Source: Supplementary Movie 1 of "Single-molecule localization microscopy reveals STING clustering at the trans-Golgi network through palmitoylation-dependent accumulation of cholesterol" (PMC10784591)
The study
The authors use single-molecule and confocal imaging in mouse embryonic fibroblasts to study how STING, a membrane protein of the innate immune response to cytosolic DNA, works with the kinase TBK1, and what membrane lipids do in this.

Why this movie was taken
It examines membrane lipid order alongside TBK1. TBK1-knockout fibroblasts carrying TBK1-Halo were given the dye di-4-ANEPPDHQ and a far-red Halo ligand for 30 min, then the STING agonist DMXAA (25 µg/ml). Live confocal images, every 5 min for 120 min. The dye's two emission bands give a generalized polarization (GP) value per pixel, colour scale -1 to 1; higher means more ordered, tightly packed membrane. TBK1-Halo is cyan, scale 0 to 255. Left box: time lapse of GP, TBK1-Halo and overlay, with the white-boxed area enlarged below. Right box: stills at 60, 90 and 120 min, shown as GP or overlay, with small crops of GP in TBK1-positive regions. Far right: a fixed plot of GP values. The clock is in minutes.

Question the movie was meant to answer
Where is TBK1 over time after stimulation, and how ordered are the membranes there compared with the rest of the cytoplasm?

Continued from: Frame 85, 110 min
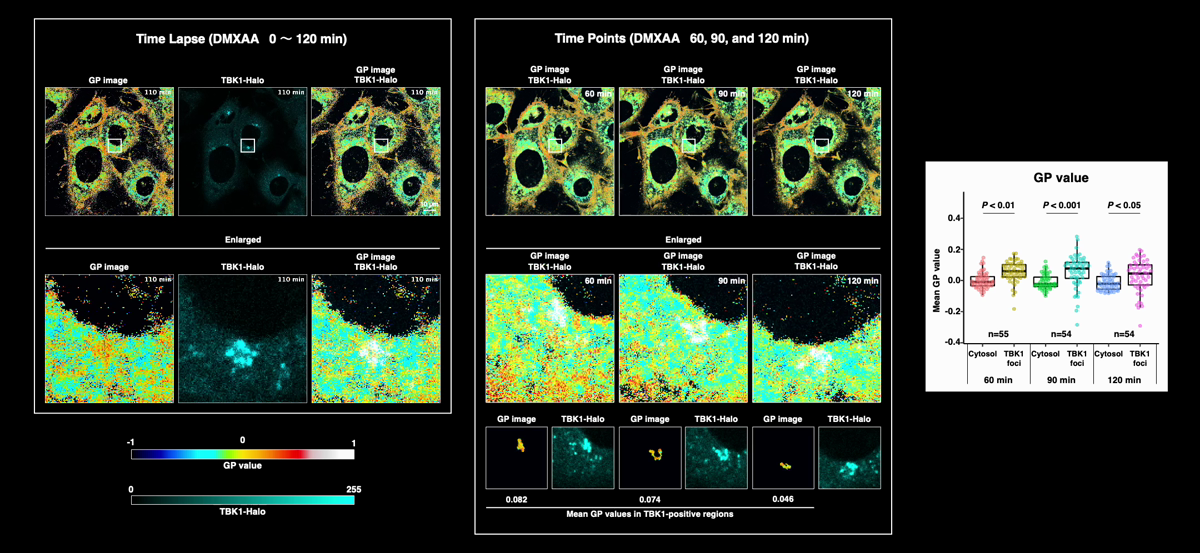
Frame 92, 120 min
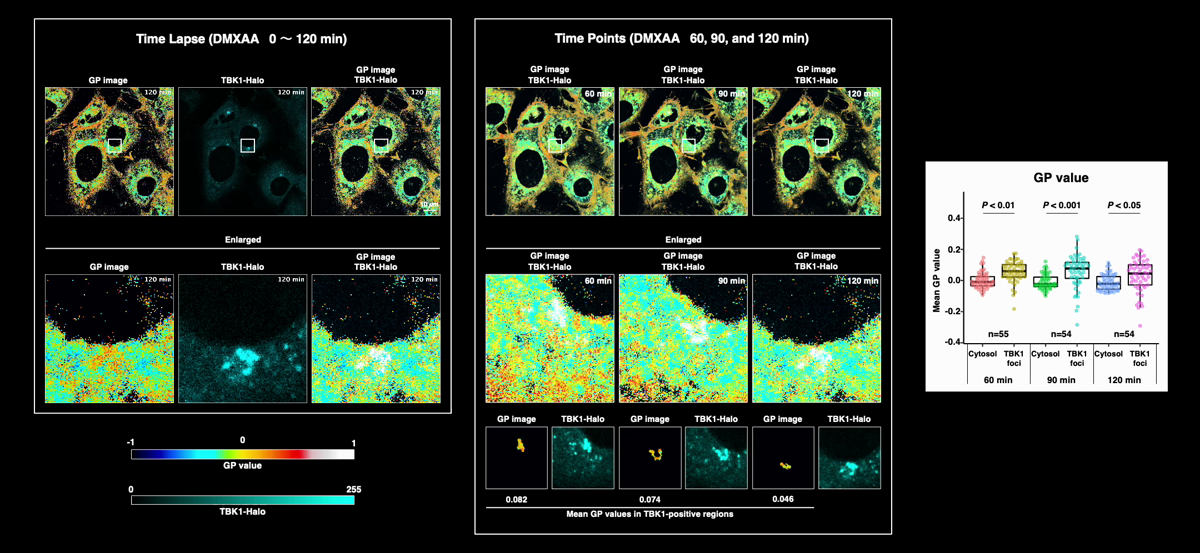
TBK1 is still held beside the nucleus two hours after DMXAA, with no clear dismantling of its docking platform. The knobbly cluster tightens into a rounded ring of foci at 115 min, then opens by 120 min into a heavy lobe near the nuclear edge and smaller foci around a dimmer centre. This loosening resembles earlier reshaping, so it need not mean STING is leaving for lysosomes; in other work on fibroblasts given DMXAA, STING enters acidic compartments only by about 3 h but reaches recycling endosomes from about 60 min (PMC10014584). Some of this perinuclear TBK1 could therefore already be on recycling endosomes. The outlying foci shift and vary in brightness, but their direction remains unresolved.

The patch of higher GP again overlaps the cluster at both times, about 0.2 above the cytoplasm around it. The marked region averages GP 0.046 at 120 min, below its 0.082 and 0.074 earlier; across 54 measurements, foci centre near 0.04 against slightly below zero in cytosol (P < 0.05). TBK1 thus remains on modestly more ordered membrane, but foci vary widely, and some fall below typical cytosol. Some may be on different membranes, such as post-Golgi carriers, or include surrounding ER. Whether order recruits TBK1 or follows STING clustering stays open.

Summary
In these fibroblasts, TBK1 moves from the soluble pool onto a perinuclear compartment after DMXAA activates STING. From other work, activated STING leaves the ER, clusters at the trans-Golgi network and offers TBK1 many docking tails, so neighbouring kinases can activate one another and phosphorylate IRF3. The movie shows only the TBK1 and membrane-order parts of this. TBK1 is diffuse through 15 min. Faint puncta appear at 20 min, close to the 18 min reported for trans-Golgi TBK1 puncta in similar cells (PMC10511044), form a broken arc by 30 min and brighten through 40 min. By 50 to 55 min most of the bright signal in the enlarged area lies in one juxtanuclear mass. From 60 to 120 min TBK1 stays there near a plateau while the compartment loosens, curves and compacts, and a second group brightens on the opposite side of the same nucleus. Diffuse TBK1 persists, and no clear dismantling is seen. Membrane order is a noisy mosaic, but from 50 min a patch of higher GP lies under the TBK1 mass and moves with it.

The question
TBK1 gathers beside the nucleus from 20 min, dominates one compartment in the enlarged area by 50 to 55 min and remains there at 120 min. The movie answers this location question clearly, although the Golgi identity is inferred and recycling endosomes may contribute after about 60 min (PMC10014584). Membranes under TBK1 are modestly more ordered. In this cell the mass reads about 0.1 to 0.2 GP above the cytoplasm right around it at every time from 50 min, weakly at 55 and 60 min and convincingly from 65 min. The pooled measurements agree: foci centre near 0.06, 0.08 and 0.04 at 60, 90 and 120 min, against about zero or slightly below in cytosol (P < 0.01, < 0.001 and < 0.05). Some foci fall below typical cytosol. No patch could be tied to TBK1 before 50 min, when foci were small, and the same compartment was not measured before DMXAA, so cause remains open.

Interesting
The ordered patch becomes easier to see with time, yet its own GP does not rise. Instead the perinuclear cytoplasm around it drifts lower. The compartment may hold its lipid packing while dye spreads from the plasma membrane into looser ER, or DMXAA may alter ER membrane. I am fairly sure of the drift in this cell and unsure of its cause; an unstimulated, equally long recording with a Golgi marker would separate these. The dye also responds differently from Laurdan to different sterols (PMC13112443), so a second order probe would help.

TBK1 foci surround a dimmer centre at 75 min and from 90 to 115 min, in a ring roughly 2 µm across. Trans-Golgi or recycling elements may gather around a centrosome, or TBK1 may line a bent cisterna or swollen vesicle. I am fairly sure of the ring and unsure of its identity; fast volumetric super-resolution with STING, a trans-Golgi marker and a centrosome marker would decide.

Cells gather TBK1 in different patterns: a large cluster in the small neighbour, a cap of foci in the large one, and in a third a compact focus that is dimmer at 120 min than at 65 min. They may differ in STING or TBK1 level, in release of TBK1, or in where the Golgi lies relative to this plane. I am fairly sure of the difference in this plane only. Whole-cell stacks with STING quantification and an IRF3 nuclear-entry reporter would show whether it matters for signalling.

